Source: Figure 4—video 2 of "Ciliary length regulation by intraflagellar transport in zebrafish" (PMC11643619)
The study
The authors made a transgenic zebrafish line, Tg(hsp70l:ift88-GFP), in which heat shock switches on Ift88-GFP, a tagged component of the IFT complex that carries material within cilia. They used it to film IFT in several kinds of cilia in living, anaesthetised larvae and to test factors that might affect it.

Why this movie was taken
It is one of a set of four movies of ear crista cilia in kif17, kif3b, bbs4 and ttll3 mutants. The frames carry no genotype label; from the order in the text this one is the kif3b mutant, lacking a subunit of the heterotrimeric kinesin-2 motor. Larvae in the matching figure are 4 days old. Single panel, greyscale: bright signal is Ift88-GFP. Spinning-disk confocal, single focal plane, 200 ms exposure. The printed clock runs from 0.00 to 23.76 s, about 0.24 s per distinct frame; some frames in the file are repeats. Scale bar 10 µm.

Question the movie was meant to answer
How does the Ift88-GFP signal behave over time in the crista cilia of a larva without Kif3b?

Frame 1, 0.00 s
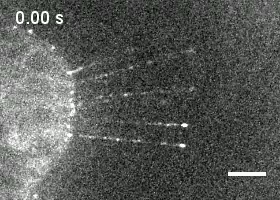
Hair cells of the inner-ear crista each send a long kinocilium into the fluid above the epithelium, and Ift88-GFP marks the machinery that maintains it. Ift88 belongs to IFT-B; in cilia generally, IFT complexes gather at the basal body, load cargo such as tubulin and assemble into trains. Kinesin-2 carries the trains to the tip along axonemal microtubules, where they are remodelled, and dynein-2 returns them. This larva, probably the kif3b mutant, tests whether trains still form and move without one subunit of the main anterograde motor.

The cilia have clearly been built: several reach about 30 µm from the apical surface. Earlier zebrafish work found the same exception: kif3b mutants lack most cilia, including macular kinocilia, yet crista cilia are unaffected (PMC5676222). That makes leftover maternal Kif3b a weak explanation, and a motor available in crista cells, perhaps a Kif3c-containing kinesin-2 or Kif17, the likelier substitute. Ift88-GFP sits in bright spots along the apical surface, probably basal-body pools, and in separate puncta along the shafts, as expected of trains. Two cilia have strong tip spots, so Ift88 reaches the far end; these could be normal turnaround pools or material whose return is slow. Gaps along the shafts may be train-free stretches or cilium leaving the focal plane. One still frame cannot show whether the puncta move, or which way.

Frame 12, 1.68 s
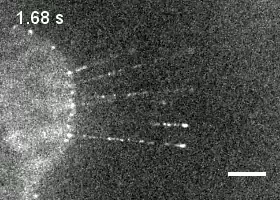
IFT trains move outward in this larva, so losing one kinesin-2 subunit has not stopped anterograde transport. Several Ift88 puncta on the middle and lower cilia end up about 1 µm farther from the hair cells, while the basal spots and bright tips barely shift, so movement of the whole cilium does not explain it. That gives roughly 0.5-0.6 µm/s, still provisional over so short a time.

A few dimmer puncta go the other way. In the distal third of the lowest cilium one moves about 2 µm toward the cell, and another starts inward near the end of the middle cilium. These are probably return trains, faster than the outward ones, and dynein-2 would be the expected motor.

On the uppermost bright cilium, the streak that was continuous with its basal spot has separated from it, leaving a gap. A train has probably left the basal pool, though a small bend out of focus could look similar.

The two strong tip pools persist. Arrival and return may balance there, or part of the material may be held; steady brightness cannot separate these. The remaining outward motor could be a kinesin-2 containing Kif3c, or Kif17, but the movie does not identify it.

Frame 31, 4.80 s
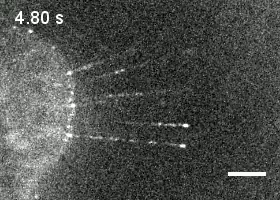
IFT runs in both directions in the mutant kinocilia, and the second cilium now shows it best. There a bright Ift88 punctum in the proximal half advances about 2 µm over 3.1 s, or 0.6 µm/s, while the basal pools hold their places. From farther out a separate punctum travels about 4 µm toward the cell in the same time, roughly 1.3 µm/s, and has nearly met the outward one at the end. Two opposed speeds on one still shaft fit different motors on the same axoneme: a kinesin-2 outward and, presumably, dynein-2 inward.

The cilium above the lowest one also sends Ift88 back from its distal end, so the material in its tip region is not simply trapped.

At the base of the uppermost cilium, the gap behind the departed streak fills by about 2.6-3.1 s, and the brightest part of the streak then lies slightly farther out. More Ift88 has probably entered behind the first train, meaning that whatever motor remains can load trains repeatedly, though a small focus change could also close the gap.

On the lowest cilium the puncta rearrange while its tip stays fixed, because trains moving out and trains moving in pass along a still shaft. Both tip pools remain strong.

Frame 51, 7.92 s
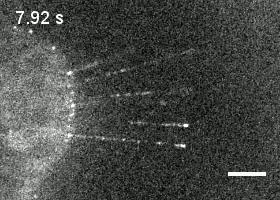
Outward and returning Ift88 trains now cross on the same kinocilia without stopping each other. On the second cilium the bright outward punctum meets the return train at about 5.5-6 s; each comes out on the far side at its own pace, the outward train at nearly 0.6 µm/s and the return train roughly twice as fast. Work on other cilia shows that outward trains use one tubule of each microtubule doublet and returning trains the other (PMC11770126), which would let them pass like this. On the middle cilium another return train covers about 4 µm inward.

The lowest kinocilium shows the outward pace best. Four successive puncta there end about 1.5-2 µm farther from the hair cell after 3.1 s, in the same order, while the basal pool and cilium tip stay put, giving roughly 0.5-0.7 µm/s.

Ift88 also fills the previously patchy shaft just above this basal pool, probably new trains entering. At the other end the tip signal extends inward. An outward train that was about 2 µm short of the tip has probably joined it, though material starting to return could add to the extension.

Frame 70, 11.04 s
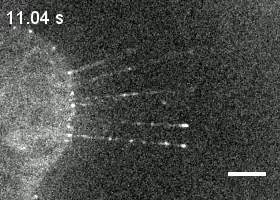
Ift88 turns round at the tip of the lowest kinocilium: a return train leaves its tip pool and heads for the cell. The inward extension of the tip signal separates as a punctum soon after 8 s, runs inward at about 1.4 µm/s, and passes through the brightest outward train near 10.3 s, where the two briefly overlap as one bright spot. The compact tip left behind therefore reflects departure. Turnaround at this tip still works, so the pool there is not simply a dead end.

Return trains are also clear on three other cilia. On the middle and second cilia each covers about 4 µm, and another on the cilium above the lowest moves in from near its tip. On that same cilium an outward train closes the last stretch and joins the tip signal, which lengthens, so arrival and return overlap in time.

Anterograde trains stay steady. Trains on the lowest cilium, and the bright puncta on the middle and second cilia, each advance about 1.5-2 µm in 3.1 s, or 0.5-0.7 µm/s. Whatever motor remains without Kif3b appears to move them at a consistent speed.

Short streaks repeatedly occupy the shaft just beyond the lowest basal pool, consistent with continued loading.

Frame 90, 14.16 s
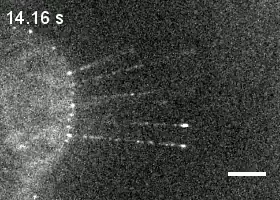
Ift88 trains appear to leave the basal pools in uneven groups, then move out at a steady pace while others return past them. On the lowest kinocilium, signal reaches out continuously from the pool at first. By about 13 s a gap has opened behind the streak, and it widens to roughly 3 µm with its trailing edge receding at about the speed of an outward train while the pool stays put. Uneven loading at the basal body would produce this. Part of the bright streak beyond the gap is a return train, which moves in from about 8 to 4 µm above the pool and crosses the outgoing material. The uppermost cilium also ends with its streak detached, but its gap comes and goes, so focus or returning material may contribute there.

Farther out on the lowest shaft, trains keep their order and each advance nearly 2 µm, as do the bright puncta on the middle and second cilia, near 0.6 µm/s. The leading train comes within about 3 µm of the tip. The return train that left this tip earlier continues inward for another 4-5 µm. On the middle cilium a return train crosses the bright outward punctum near 12.3 s.

Both tip pools stay compact without clear growth, as expected when arrival and removal roughly match.

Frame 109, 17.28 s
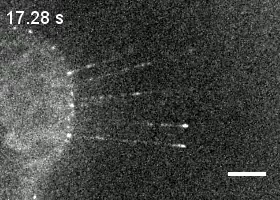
An outward Ift88 train reaches the tip pool of the lowest kinocilium. The bright train behind the tip closes the last 3 µm and fuses with it by about 17.3 s, leaving one elongated signal. The streak farther back advances nearly 2 µm, and the proximal punctum on the second cilium moves similarly, near 0.6 µm/s.

Return trains keep crossing this traffic. One on the middle cilium and one on the lowest each run 4-5 µm toward the cell, about twice the outward pace, so the two directions remain active together on the same shafts.

The bright outward punctum on the middle cilium covers only about 1.5 µm, or 0.5 µm/s, so pace is slightly less uniform than I suggested. That train may carry fewer engaged motors, or its cilium may tilt through the focal plane.

On the uppermost cilium, Ift88 becomes brightest about 5 µm out. This is probably a train that was already some 3.5 µm out when the interval began, so it is no sign of a fresh round of loading. Mid-shaft puncta on the lowest cilium dim at the end, but several basal spots fade too, so focus drift and bleaching are likelier than loss of trains.

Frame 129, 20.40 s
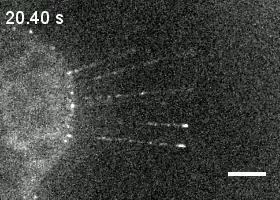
Two-way traffic continues, and small differences in outward speed on one cilium are now clearer. On the middle kinocilium, the bright Ift88 punctum advances only about 1.2 µm (0.4 µm/s) while a dimmer outward punctum behind it covers nearly 2 µm. Tilt would slow neighbours on a straight shaft alike, so this weakly favours fewer or less active motors on the bright train. A return train emerges on the inner side of that punctum near 17.5 s and runs about 5 µm inward, so overlap as they part could exaggerate the slowing. An earlier return train on this cilium fades within 5 µm of the base, close to completing its trip.

On the lowest cilium, the trailing edge of the proximal streak recedes, leaving several µm of shaft above its basal pool without a clear follower, as uneven loading would produce. On the uppermost cilium, the basal signal elongates near 18.2 s and a separate punctum lies about 2 µm out by 20.4 s. Faint tracks lead inward to both, so these are more likely trains arriving home than newly loaded ones, though the signal is weak.

The lowest tip is about 20% brighter after the bright train's arrival than before, while its outer end stays fixed, so the pool keeps what it received for now.

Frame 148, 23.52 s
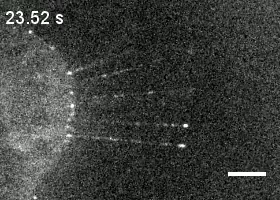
Anterograde IFT persists to the end of the recording, and the train that had seemed slow now keeps normal pace. On the middle kinocilium the bright Ift88 punctum advances about 2.1 µm in 3.1 s (nearly 0.7 µm/s), so its slow spell was temporary and a lasting shortage of active motors loses support. The leading proximal punctum on the second cilium and the streak on the lowest one each cover nearly 2 µm.

The shaft above the lowest basal pool stays almost empty: any signal there flickers within the noise, and no strong train enters. Loading at this base is probably sparse now, although the basal pool itself has faded more than the cell body has bleached, so focus or a smaller pool may contribute. The faint return train that has crossed this cilium is still moving inward, about 8 µm from the base at the end, and weaker inward puncta run down the second cilium.

Both tip pools stay compact and bright, consistent with removal balancing arrival. If this is the kif3b mutant, Kif3b is not essential here for outward IFT or for the return that depends on it; only sibling controls could show whether speed or frequency changes.

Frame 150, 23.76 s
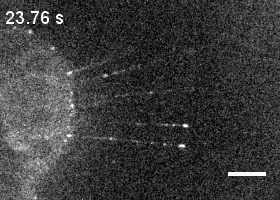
The IFT system does not visibly change in this last 0.24 s, and none would be expected: an outward train at about 0.6 µm/s covers only 0.15 µm in that time, and a return train at 1.3 µm/s about 0.3 µm, both too little to measure in one step. The bright Ift88 puncta on the second and middle kinocilia and the streak on the lowest one stay essentially where they were, and both tip pools remain compact.

Faint signal just beyond the lowest basal pool drops within this single step. Trains at either measured pace could not clear 2-3 µm of shaft so quickly, and the drop is no larger than the noise, so it is not a loading event. Single-frame gaps above a basal pool therefore say nothing about loading. The gap near 13-14 s, whose edge receded over several frames at the speed of an outward train, remains better support for uneven loading.

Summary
Hair cells of the crista maintain kinocilia about 30 µm long by moving IFT trains, marked by Ift88-GFP, along the axoneme. In cilia generally, kinesin-2 carries trains outward from basal-body pools and dynein-2 returns them. Here both directions ran throughout. Outward trains moved at about 0.6 µm/s on four cilia (individual trains mostly 0.5-0.7). Dimmer return trains moved at about 1.2-1.5 µm/s, roughly twice as fast. Opposed trains crossed without stopping, for example on the second cilium near 5.7 s and the middle one near 12.3 s. A bright outward train on the middle cilium slowed to about 0.4-0.5 µm/s at 14.2-20.4 s, then regained normal pace by 23.5 s.

At the lowest tip, a return train left soon after 8 s and crossed an outward train near 10.3 s; that outward train joined the tip at about 17.3 s. Near 13-14 s a gap opened behind a streak leaving the lowest basal pool and widened at train speed, suggesting uneven loading. Few clear trains followed there. Two tip pools stayed compact and bright while trains arrived and left.

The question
The movie answers this well for one larva. Ift88-GFP moves as discrete trains both outward (about 0.6 µm/s) and back (about 1.3 µm/s), while basal and tip pools persist. The lowest cilium between 7.5 and 17.3 s shows departure from the tip, crossing and arrival; the second cilium between 1.7 and 8 s shows crossing best. If the larva is the kif3b mutant, Kif3b is not essential for IFT in either direction or for long kinocilia at this age. This agrees with earlier work in which crista cilia were unaffected in kif3b mutants while most other cilia, including macular kinocilia, were absent (PMC5676222).

In the study's crista movie of the line with no mutation named, the same measurement gives about 0.4-0.5 µm/s outward and 1.0-1.2 µm/s inward, so transport here is at least not slower. One larva each cannot show a real difference in speed or train frequency. The genotype is inferred from the order of the text.

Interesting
1. Two cilia hold strong Ift88 tip pools, yet return trains leave their distal ends, so the pools exchange material. The line without a named mutation also has bright tips, so they need not reflect loss of Kif3b. The fainter ends on other cilia could lie out of focus. Confidence is high for exchange, low for why tips differ. Volume imaging, then bleaching the tip pool and timing its recovery, would measure turnover.

2. Loading at the lowest base looked busy at about 6-12 s and sparse afterwards, and one gap travelled outward. Entry at the basal body may be gated or occur in bursts. Confidence is moderate for uneven spacing, low for bursts, because the basal pool also faded and focus may have shifted. Longer kymographs with a second, uniform axoneme marker would test it.

3. Crista cilia seem to have a motor that substitutes for Kif3b, since outward trains keep a similar pace on different cilia. A kinesin-2 with Kif3c, or Kif17, could supply it; short crista cilia form even without Kif3a (PMC5676222), which suggests that more than one motor may act. Confidence is moderate for substitution, low for the motor. Measuring both train directions in kif3b;kif3c and kif3b;kif17 double mutants alongside siblings, and imaging tagged motors with Ift88, would identify it.

